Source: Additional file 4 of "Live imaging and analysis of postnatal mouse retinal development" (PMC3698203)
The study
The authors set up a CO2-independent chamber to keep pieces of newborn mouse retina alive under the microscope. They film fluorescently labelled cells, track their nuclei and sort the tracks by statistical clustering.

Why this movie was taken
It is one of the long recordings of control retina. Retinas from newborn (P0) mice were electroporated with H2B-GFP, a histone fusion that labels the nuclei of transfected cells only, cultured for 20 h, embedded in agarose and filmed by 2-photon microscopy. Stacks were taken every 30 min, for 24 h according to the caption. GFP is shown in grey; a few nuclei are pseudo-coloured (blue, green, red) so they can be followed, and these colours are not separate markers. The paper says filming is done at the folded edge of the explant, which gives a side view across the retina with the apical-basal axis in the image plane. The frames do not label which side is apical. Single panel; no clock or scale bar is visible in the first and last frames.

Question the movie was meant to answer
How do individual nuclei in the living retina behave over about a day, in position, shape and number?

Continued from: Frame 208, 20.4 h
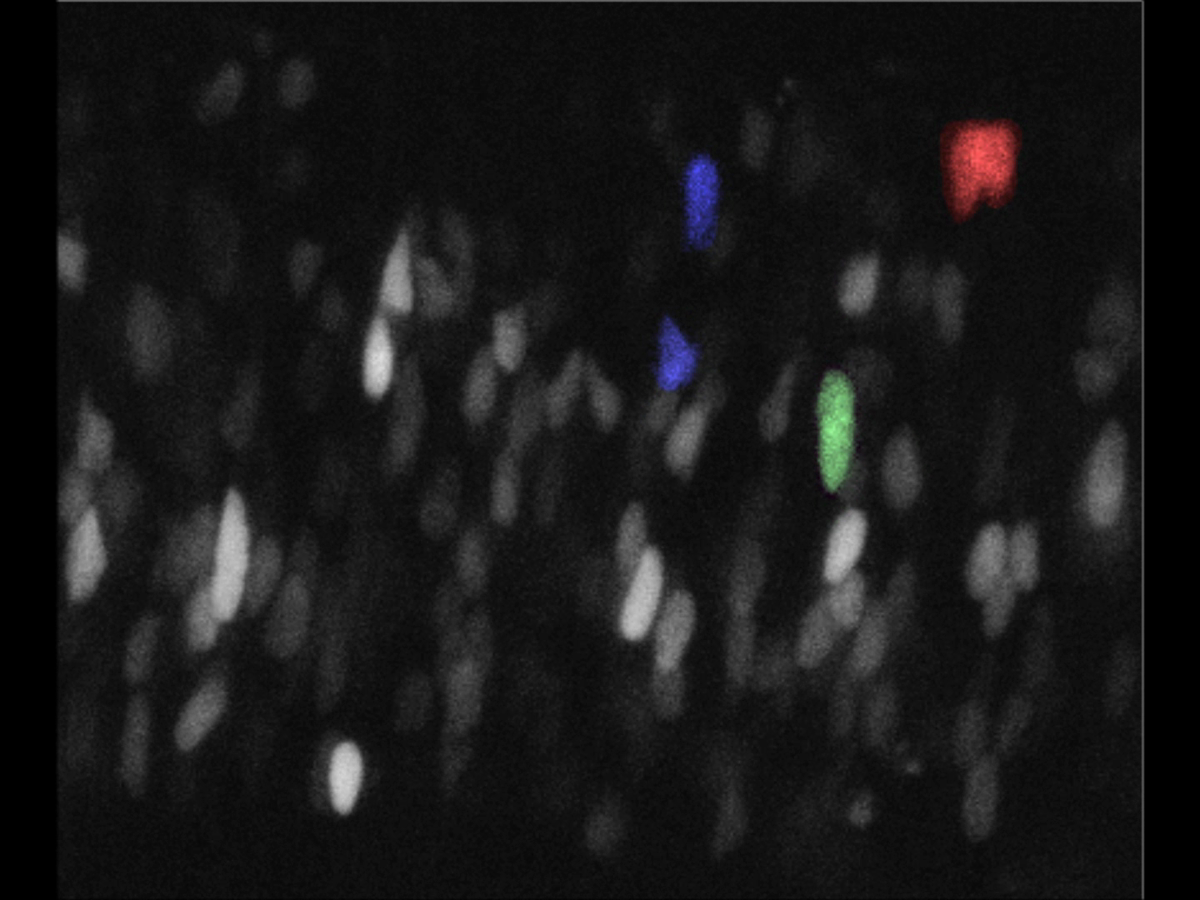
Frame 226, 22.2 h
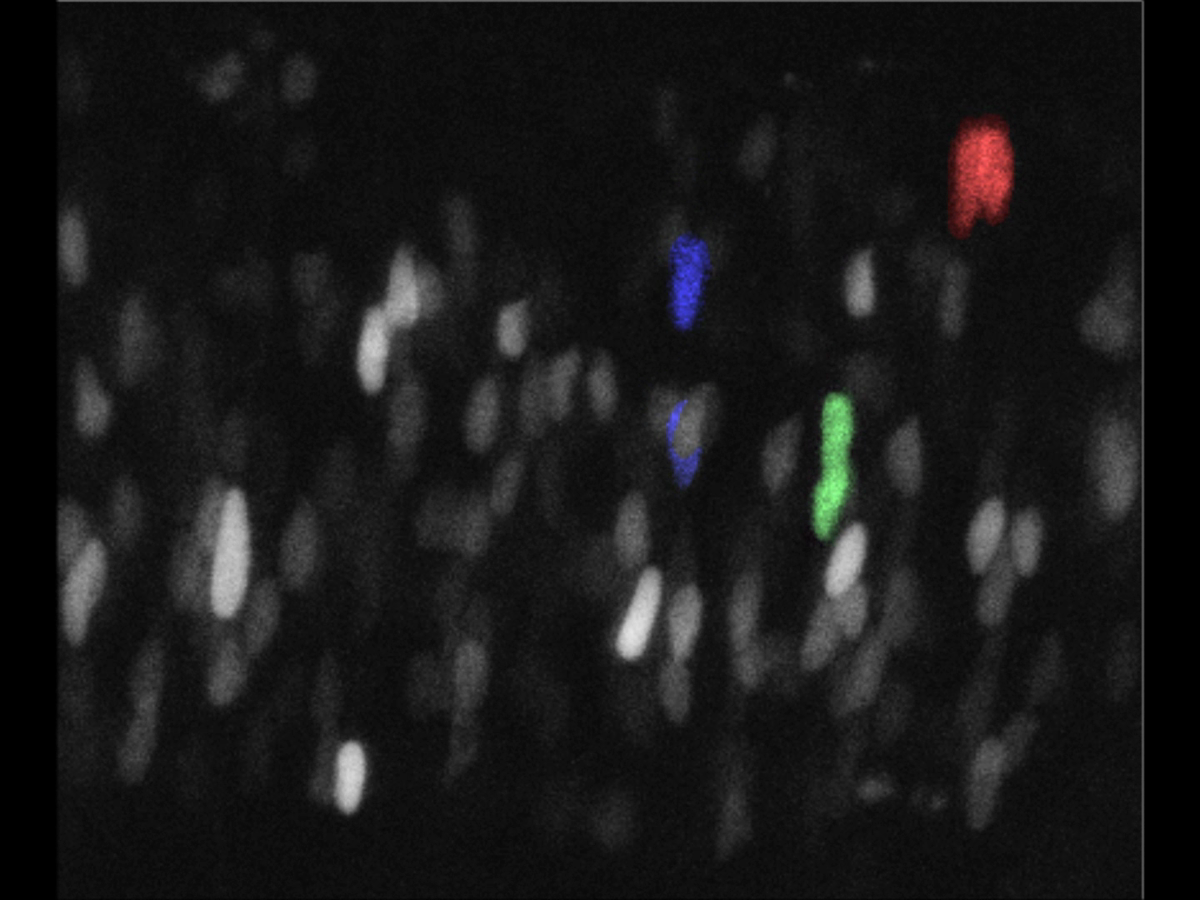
Both daughters of the blue-tracked progenitor now move basally, one by about its own length and the other by about three-quarters, but at different times, so their nuclei are still positioned independently. The basal one jumps first, within about 0.9 h, then holds. The apical one creeps until 21.3 h, then makes most of its move by 22.2 h, finally leaving the apical side about 14 h after condensation. The basal daughter's hollow outline is overlap with a dim neighbour that barely moves; it has probably slid past within the crowded band, in its own process, though with so much of it hidden its identity rests on the tracking.

The green profile lengthens basally and gains a waist, confirming two overlapping nuclei and not fusion, though which daughter now leads is unclear.

The red cell's chromatin narrows, elongates basally and deepens its notch without separating. Two touching daughters beginning to reshape after mitosis fit best, echoing blue's slow resolution, but one irregular or faultily segregated mass remains possible.

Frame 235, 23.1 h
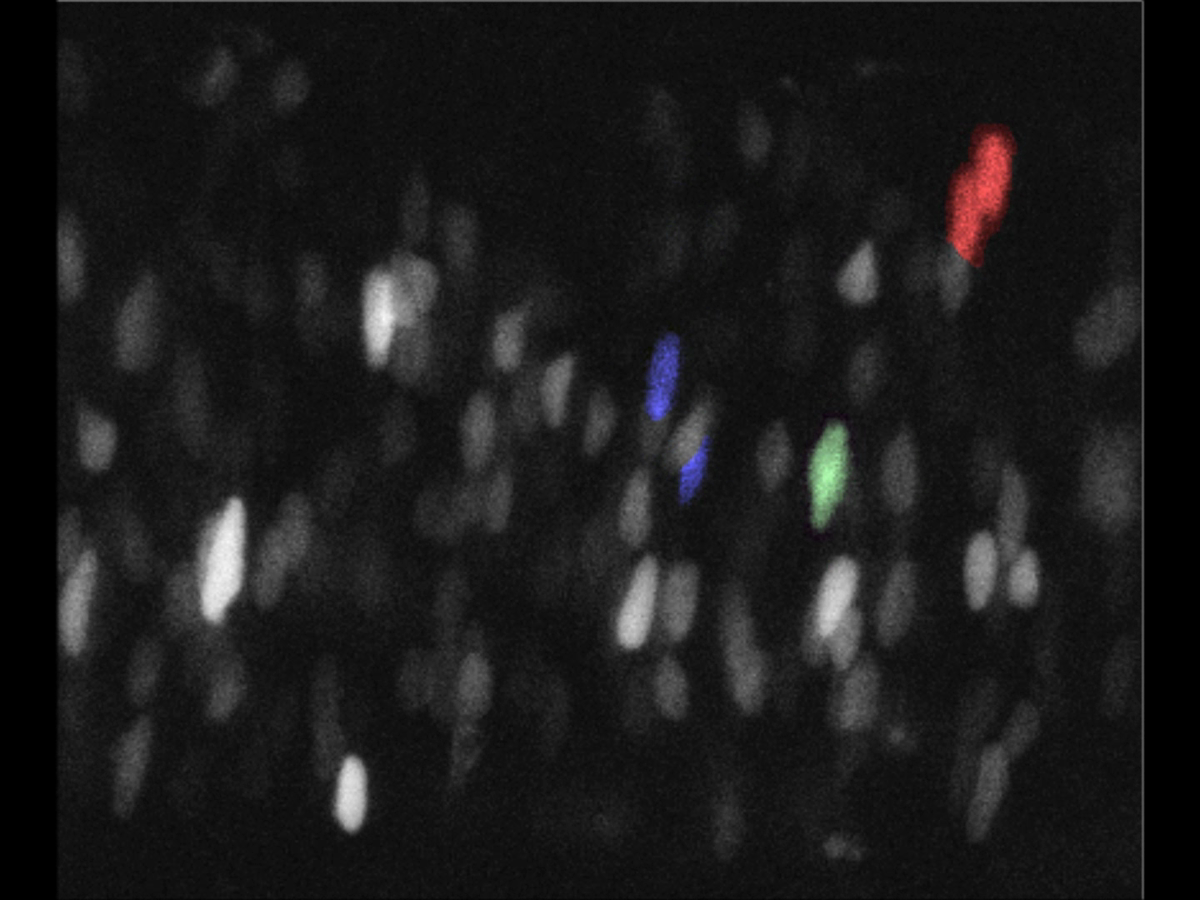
The blue-tracked cell's apical daughter now runs back into the crowded band. It travels about its own length basally in under an hour and slims, as if squeezed into a narrow radial process. Its sister advances only slightly, still partly covered by a dim neighbour, so the gap between them closes to almost nothing. Both daughters therefore reach similar depths by separate, intermittent moves, and their early difference in departure did not set a lasting separation.

The red cell's chromatin stretches further basally into two staggered lobes, the lower one tapering, while its apical end hardly moves. This strengthens the case for two touching daughters, one beginning to leave first, and weakens a single irregular mass. They are still not separate, so division remains probable.

The green profile shortens to one spindle, its ends drawing inward. The daughters probably now overlap almost completely, though one could have left focus. The bright nucleus just basal to them moves basally, opening a gap, so crowding from below is unlikely to explain the shortening.

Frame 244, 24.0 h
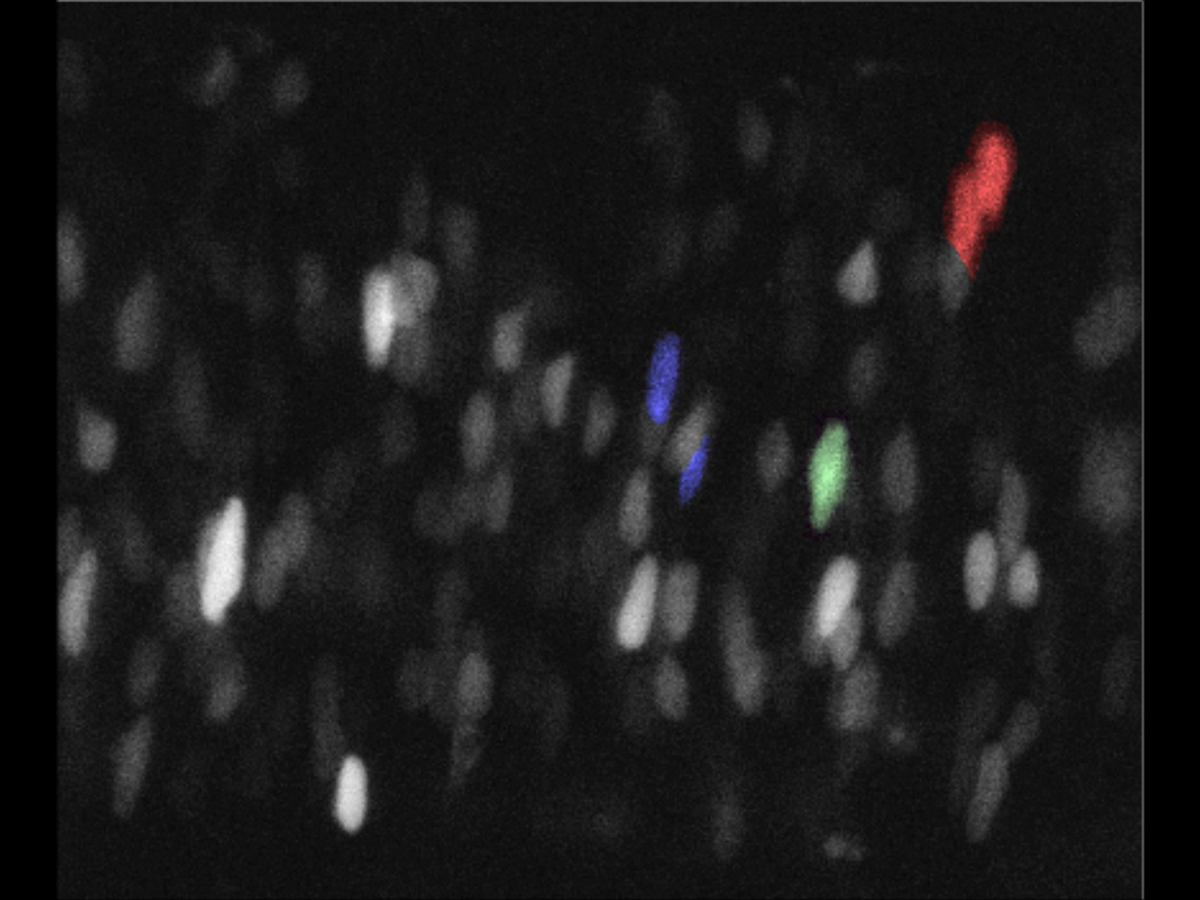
The retina shows no new movement because no new image follows 23.1 h: the last view is held to the end, with labelled nuclei at every depth, including the blue and green daughters, unchanged. This stillness says nothing about migration ending.

The red cell's apparent basal lengthening is a change in the tracking outline where it borders a dim neighbour, not movement of chromatin, and the basal taper I read at 23.1 h may also come partly from this overlap. Its two staggered lobes still favour touching daughters, but division remains unproven.

Across the recording, three progenitors ran apically and rounded up hours apart. Green most likely divided, blue resolved into two nuclei, and red probably divided. The separated daughters returned basally by independent, intermittent moves; their fates cannot be read from H2B-GFP.

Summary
The P0 retina is a pseudostratified epithelium in which each progenitor moves its own nucleus along a narrow radial process, out of step with its neighbours. At 0 h the three tracked nuclei are elongated interphase nuclei in the crowded band. Blue runs apically in fast bursts at about 5–6 h, rounds at 7.1 h and condenses by 8.0 h. Green advances, stalls at 9.8 h, then rounds apically by 11.6 h and appears as two nuclei at 13.3 h. Red wavers until about 11 h, creeps apically, runs from 15.1 h and is large, round and patchy by 18.7 h. This sequence matches the G2 apical migration and mitosis known from other neuroepithelia, though G2 itself is inferred. Blue's daughters resolve at 16.0 h and are both in the band by 23.1 h. Green's drift basally and overlap from about 20 h. Red's chromatin ends as two touching lobes. Actomyosin probably drives the runs, as in zebrafish retina, where microtubule motors play a minor part (PMC2791877), with crowding adding passive shifts.

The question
The movie answers this partly. Position is clearest: nuclei move independently and radially, alternating pauses with runs of about a nuclear length within 0.9 h, and near-stationary neighbours exclude simple drift (3.6, 8.0, 15.1 h). Nuclei are slender in the band, round up apically (red, 18.7 h), and slim again on return (blue, 23.1 h), although overlap often distorts outlines. Number is least certain: green most likely becomes two (14.2 h), blue resolves into two (16.0 h), and red remains unproven (23.1 h). The paper's 3-min recording, whose nuclear pattern best matches the end of this one and so probably continues it, shows two nuclei end to end where green's profile ended. Only 27 different images fill the movie, one per 0.9 h of labelled time and none after 23.1 h, so no clear anaphase was caught. At the stated 30 min per stack they would span about 13 h and all durations would nearly halve; nuclei shift between images about as much as in an hour of the 3-min recording, which favours the labelled times. Total counts are confounded by focus, overlap and slowly rising brightness, and three selected cells cannot represent the population. The movie gives no fates.

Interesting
1. Resolution into separate nuclei takes very different times after rounding: green about 2.7 h, blue about 9 h, red unfinished after about 4–5 h. In zebrafish retina most daughters leave the apical surface within minutes (PMC7538155). Daughters may linger apically here, or mitosis may be slow or faulty; strong illumination prolongs mitosis in human cells (PMC10620154). Confidence in the difference is moderate, in its cause low. Test: membrane and tubulin reporters, faster stacks and varied laser dose.

2. Sister nuclei leave the apical side unequally, yet later reach similar depths (blue 16–23 h; green 14–20 h). In zebrafish retina the sister inheriting the basal process moved more basally at first in 15 of 16 pairs (PMC7679139), so unequal inheritance could delay one sister here without fixing its position. The movement is fairly secure, the mechanism a guess. Test: sparse membrane labelling, myosin or dynein inhibition, and fate staining of tracked sisters.

3. One small compact nucleus fades by about 10 h, and a round body beside red becomes a cluster of spots between 11.6 and 13.3 h and has largely faded by 16.9 h. This could be cell death followed by engulfment; in zebrafish retina Müller glia and microglia clear dying cells together (PMC10820749). Other specks lie at the basal edge from 10.7 h onward, so basal transport of debris is not shown. Confidence in death is low to moderate, because focus changes could mimic it. Test: a caspase reporter with labelled microglia and Müller or progenitor membranes.

